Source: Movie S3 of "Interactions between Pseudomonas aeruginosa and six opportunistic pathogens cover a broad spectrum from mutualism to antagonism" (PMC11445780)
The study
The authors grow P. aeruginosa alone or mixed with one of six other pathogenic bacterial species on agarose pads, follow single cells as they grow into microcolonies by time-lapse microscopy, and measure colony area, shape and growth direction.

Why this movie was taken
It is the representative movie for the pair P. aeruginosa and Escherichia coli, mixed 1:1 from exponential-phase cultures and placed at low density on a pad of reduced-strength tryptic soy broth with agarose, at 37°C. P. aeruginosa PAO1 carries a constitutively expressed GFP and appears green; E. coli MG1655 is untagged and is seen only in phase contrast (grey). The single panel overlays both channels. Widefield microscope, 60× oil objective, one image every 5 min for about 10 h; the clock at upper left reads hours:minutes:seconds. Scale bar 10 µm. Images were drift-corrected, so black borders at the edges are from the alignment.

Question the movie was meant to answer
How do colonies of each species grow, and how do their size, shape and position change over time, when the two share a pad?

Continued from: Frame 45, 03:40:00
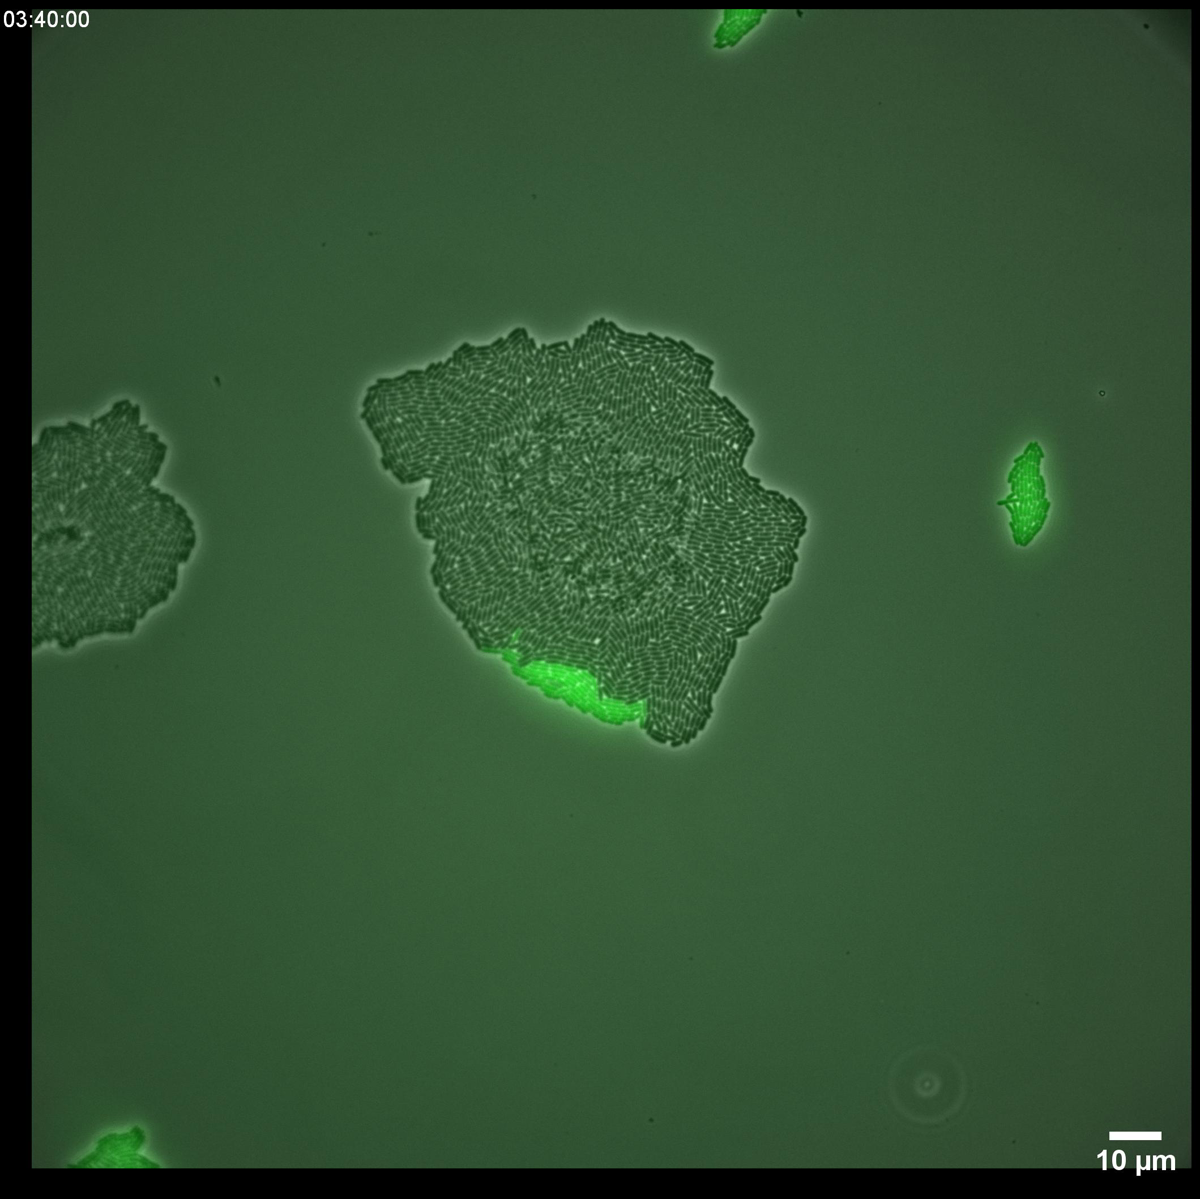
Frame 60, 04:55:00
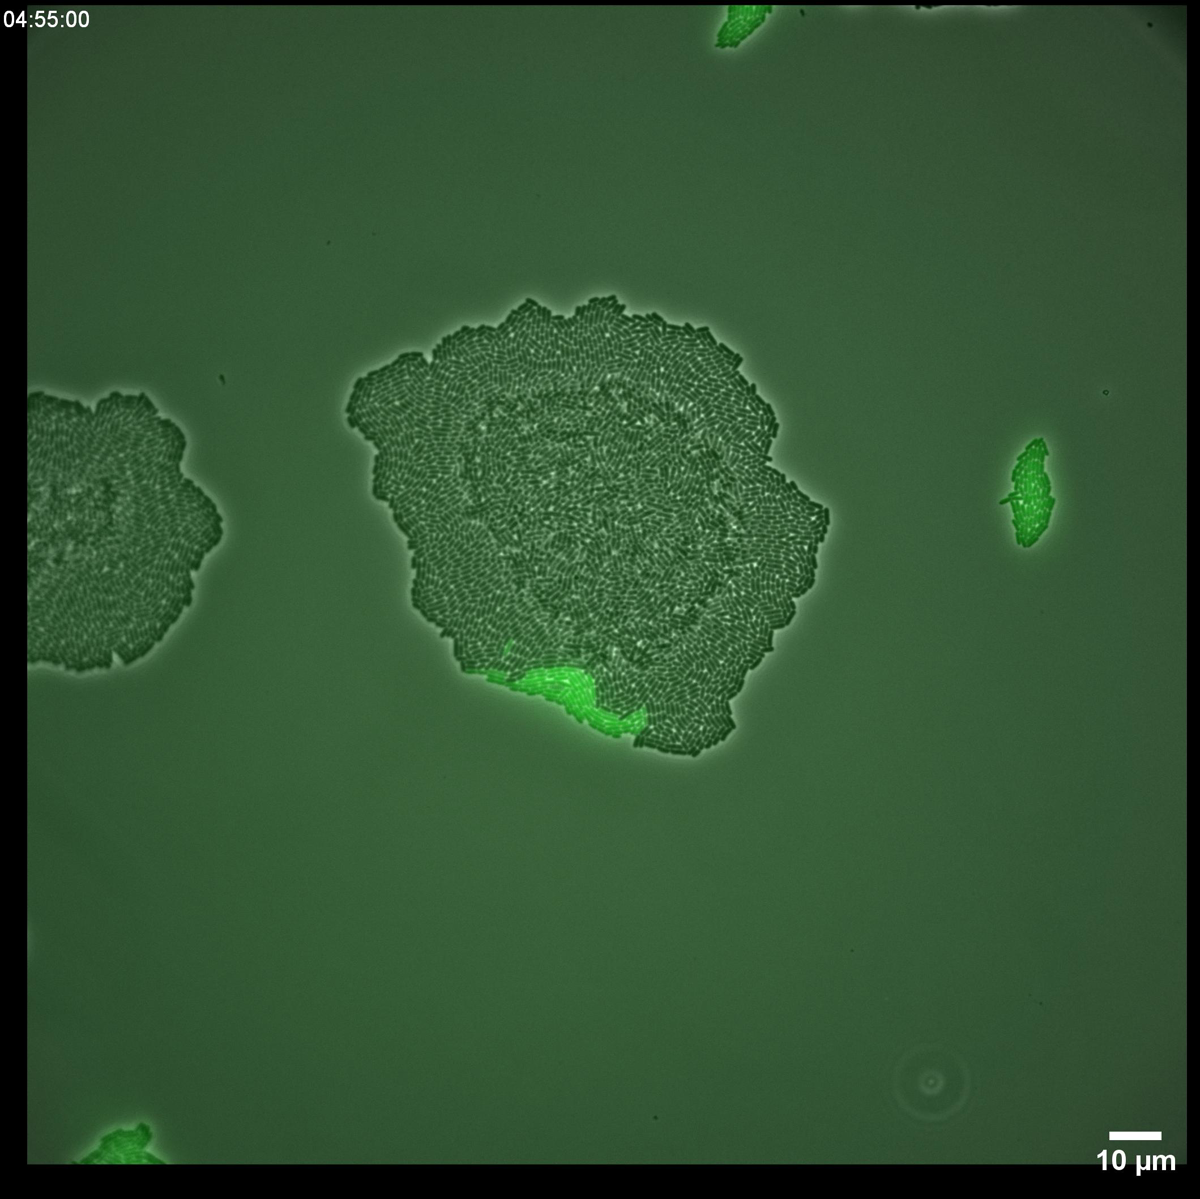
Growth is now stalling across the whole pad. The central *E. coli* sheet, which once nearly doubled in 25 min, gains only about a quarter in area over 75 min, mostly before 04:20, and barely moves after 04:30. Its disordered, probably double-layered core spreads to about 55 µm across, then also stops, so stacking cannot account for the later arrest. Many *E. coli* rods look shorter, as when cells entering stationary phase divide faster than they elongate.

The distant *E. coli* levels off at the same time, and the untouched *P. aeruginosa*, already growing slowly, adds less than a tenth, so shared depletion of nutrients or oxygen, or acidification, is more likely than contact inhibition. The edge of another *E. coli* colony has also grown into view at the field margin, a reminder that the pad feeds more cells than those in the centre. GFP keeps dimming in both *P. aeruginosa* colonies, the one in contact and the isolated one alike; reduced synthesis, bleaching, acid quenching or oxygen-limited GFP maturation could each contribute.

Before the stall, *E. coli* lobes bent the adjoining *P. aeruginosa* strip and drew its far end into a thin tail along the edge. It survives as a peripheral patch, with no visible lysis or invasion on either side.

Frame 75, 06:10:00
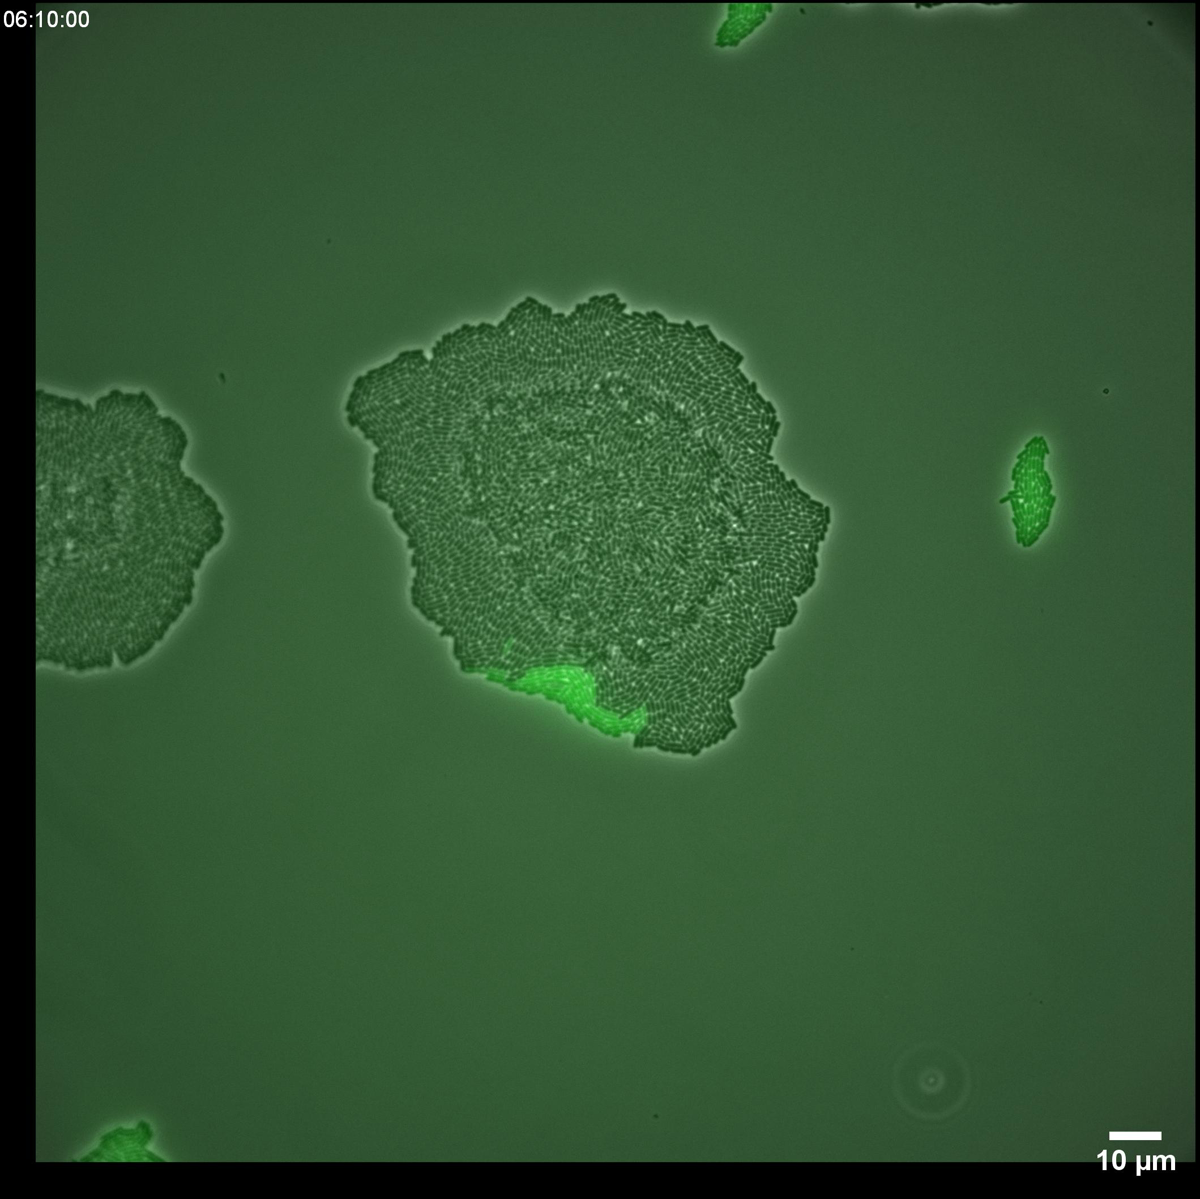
Both species have stopped growing and now sit in a stationary state. Over 75 min, the *E. coli* outlines keep the same lobes and notches, the double-layered core does not spread, and the *P. aeruginosa* strip keeps its bend and thin tail. Even the single rod jutting from the isolated *P. aeruginosa* colony stays put, so no twitching dispersal follows starvation here.

Separated colonies of the same species stopped together, but the two species did not: both *P. aeruginosa* colonies had nearly stalled some two hours before both *E. coli* sheets. This points to pad-wide conditions that *E. coli* tolerated for longer. Oxygen is one candidate: *E. coli* can ferment the glucose in standard tryptic soy broth, whereas *P. aeruginosa* depends largely on respiration. Fermentation acids are another, since in sugar-rich co-cultures *E. coli* acetic and lactic acid inhibit *P. aeruginosa* (PMC6783455). This movie cannot test either.

More than 3.5 h after first contact, *P. aeruginosa* retains GFP, suggesting largely intact envelopes though not proving viability, and the bordering *E. coli* shows no obvious lysis. In other work, PAO1 fires its H1 type VI system mainly in retaliation (PMC7589516), and K-12 *E. coli* lacks a functional one, which would fit this quiet border.

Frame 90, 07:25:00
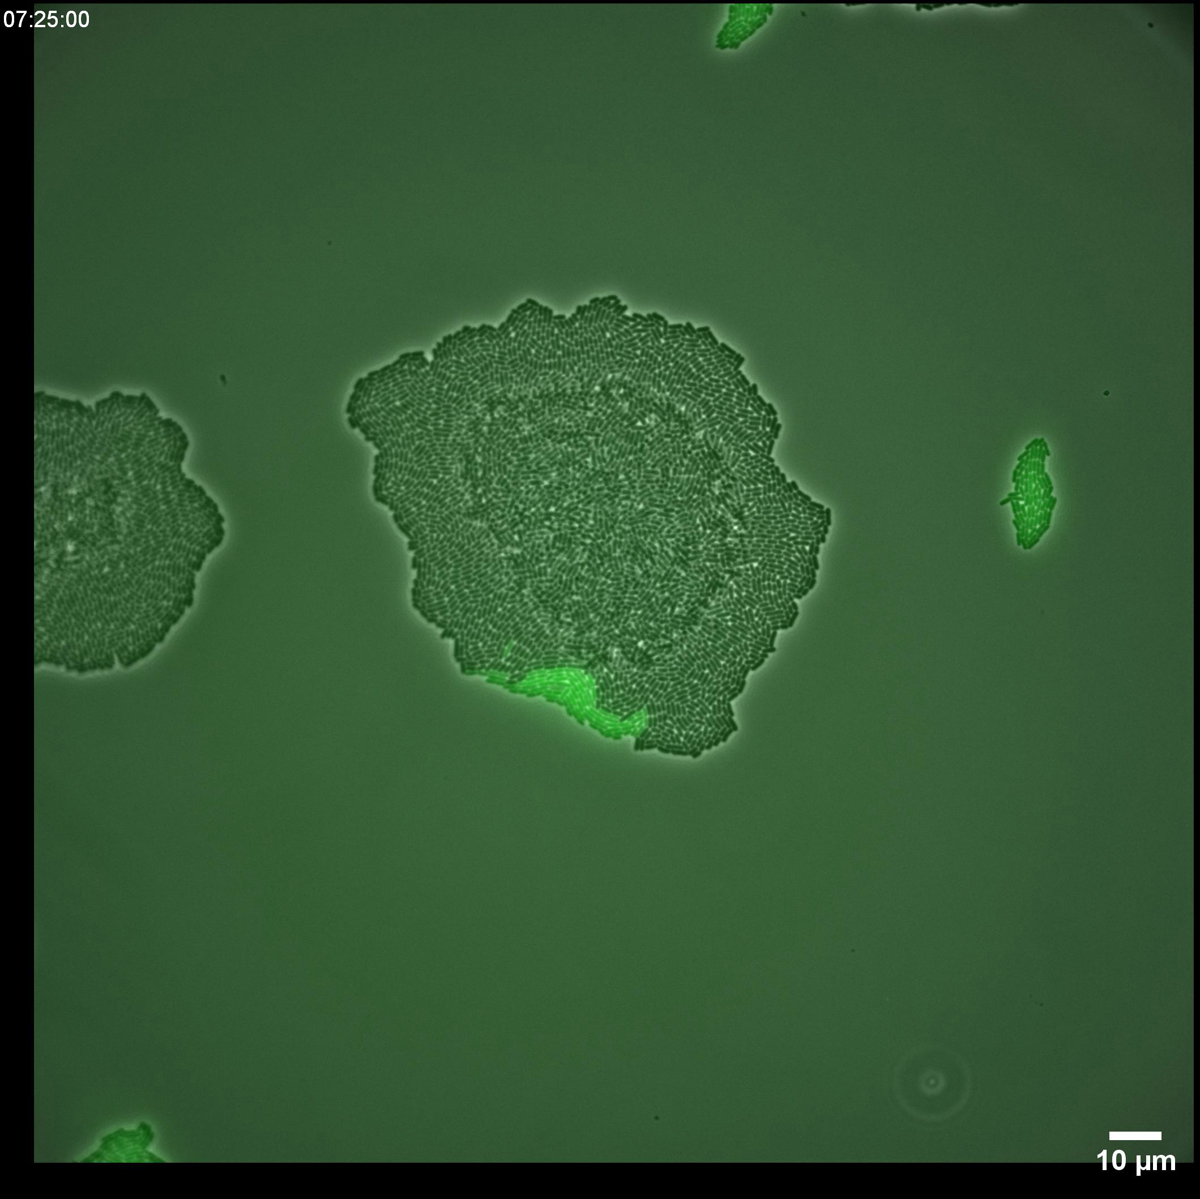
Both species remain in stationary phase, with no sign of renewed growth. The *E. coli* sheets keep the same lobes, notches and double-layered core for another 75 min, and the *P. aeruginosa* strip, its thin tail and the rod jutting from the isolated colony all hold their places.

The length of the arrest is informative: nearly three hours without expansion is long for a brief lag while cells switch to a second carbon source. In other cultures, both species can respire the acetate *E. coli* excretes, so the lack of regrowth is compatible with oxygen limitation, though exhaustion of another nutrient or acidification would look the same.

*P. aeruginosa* against *E. coli* still retains GFP and is brighter than the isolated colony. It was already about a fifth brighter as a founder pair, long before contact, probably because it lies nearer the centre of the illuminated field. The lead has since widened to nearly half, which could reflect cells packed or stacked more thickly rather than higher expression. Either way, it gives no hint of widespread envelope rupture. No lysis or invasion is visible on either side of the border.

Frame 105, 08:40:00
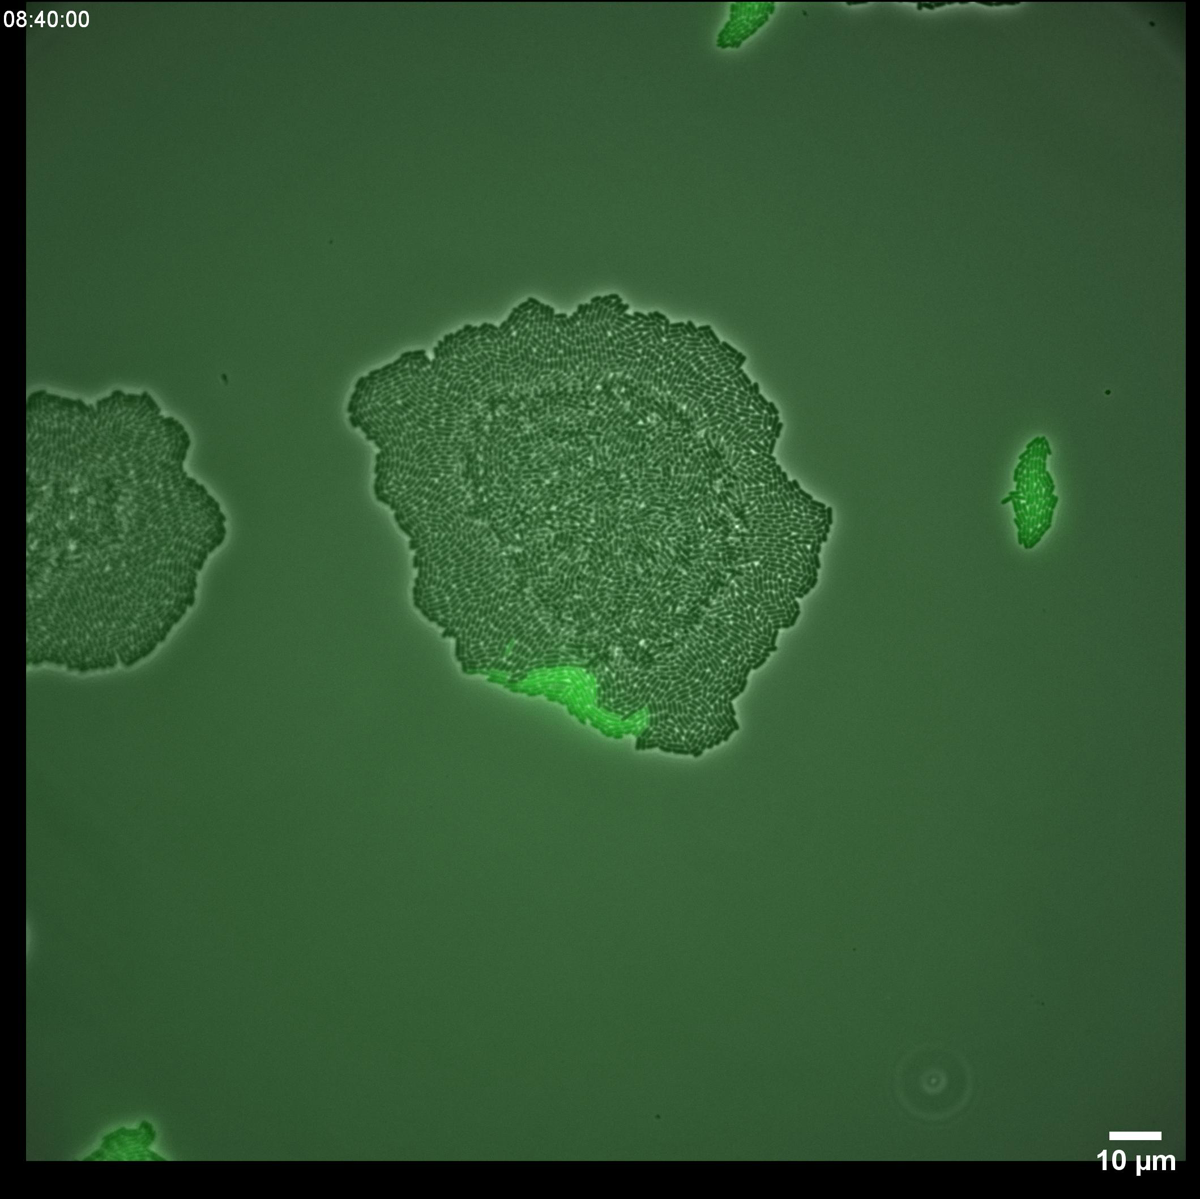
Both species stay arrested, now more than four hours after expansion stopped. The *E. coli* sheets keep their lobes and double-layered cores, and neither the bent *P. aeruginosa* strip nor the isolated colony visibly spreads or moves. The strip does not recoil, so its deformation is lasting: growth rearranged its cells, and nothing now drives them back.

The two species have touched for over six hours without visible lysis or a retreating border, which weakens the case for slow lytic killing. Subtler antagonism is harder to exclude. In other cultures, *P. aeruginosa* makes quinolones and phenazines mainly at high density, and these can inhibit respiration and growth; here such inhibition would leave little trace, because *E. coli* has already stopped growing. GFP persists in both *P. aeruginosa* colonies, but because the protein is stable, this suggests retained envelopes rather than ongoing synthesis. The viability of untagged *E. coli* likewise cannot be read from phase contrast alone.

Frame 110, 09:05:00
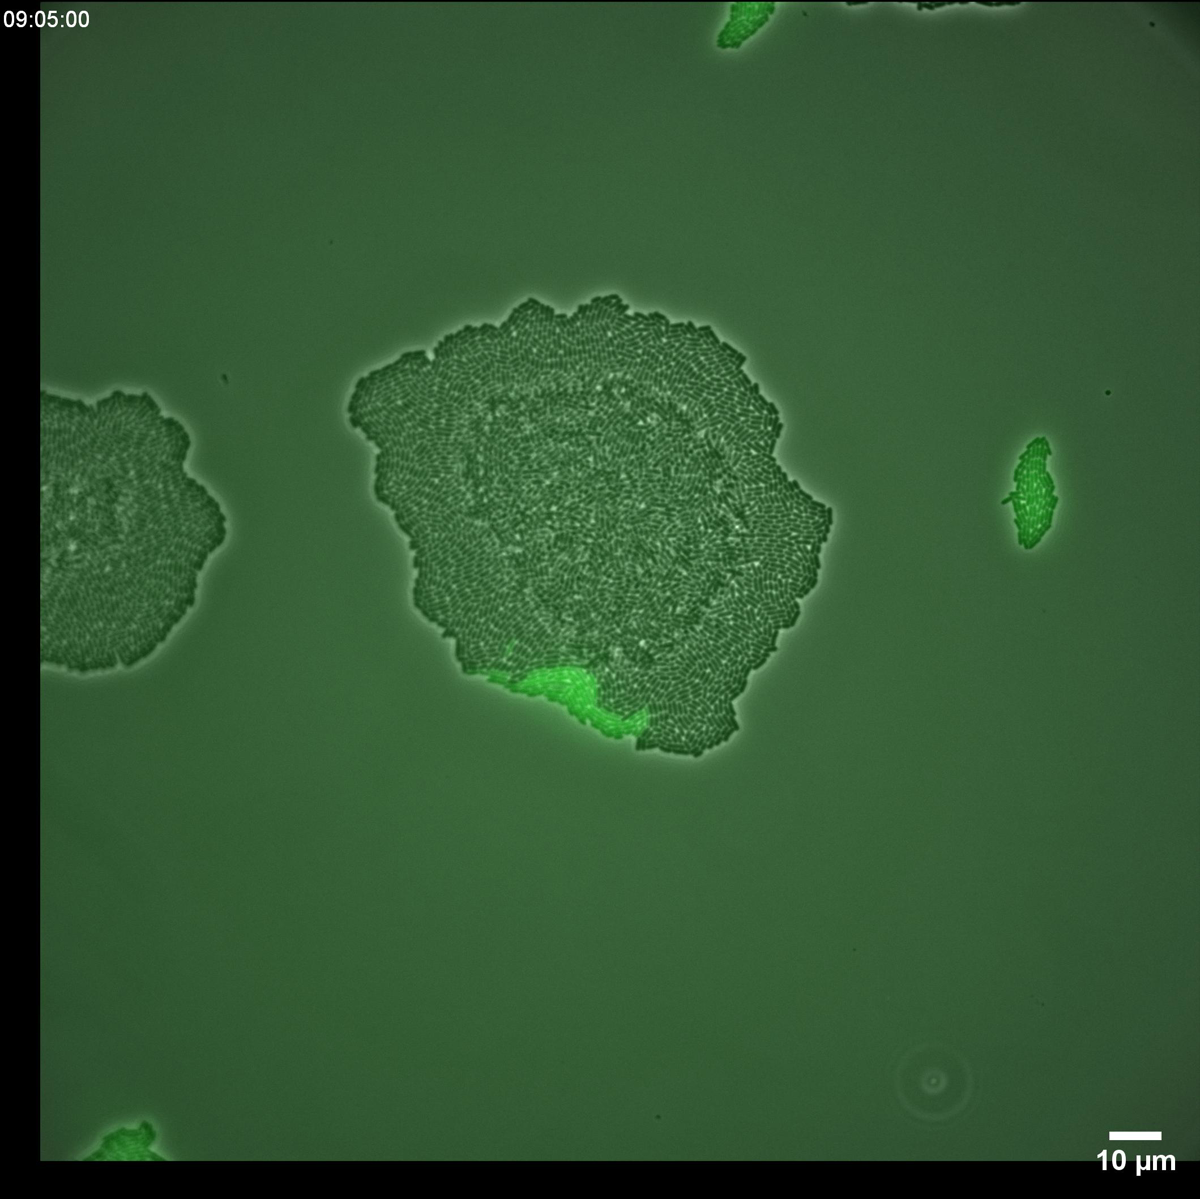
Both species stay in stationary phase, and nothing visibly grows, moves or lyses over these 25 minutes. The distant *E. coli* colony only looks narrower because the alignment border now hides more of it; its exposed lobes are unchanged.

The most informative cells are probably the few *P. aeruginosa* near the thin tail, caught inside the *E. coli* edge. They have *E. coli* on several sides, so they and their neighbours should be the most exposed to any contact-dependent attack, yet they keep their GFP and position, and no gap opens in the surrounding *E. coli*, whose rods remain phase-dark. That again argues against widespread lysis, though not against non-lytic inhibition.

The unequal colony sizes are therefore held over from the growth phase: *E. coli* claimed most of the area before the pad-wide arrest, and neither species is now visibly gaining ground. In other cultures, starved cells lower ribosome activity and induce RpoS-dependent stress protection, which could help both persist here.

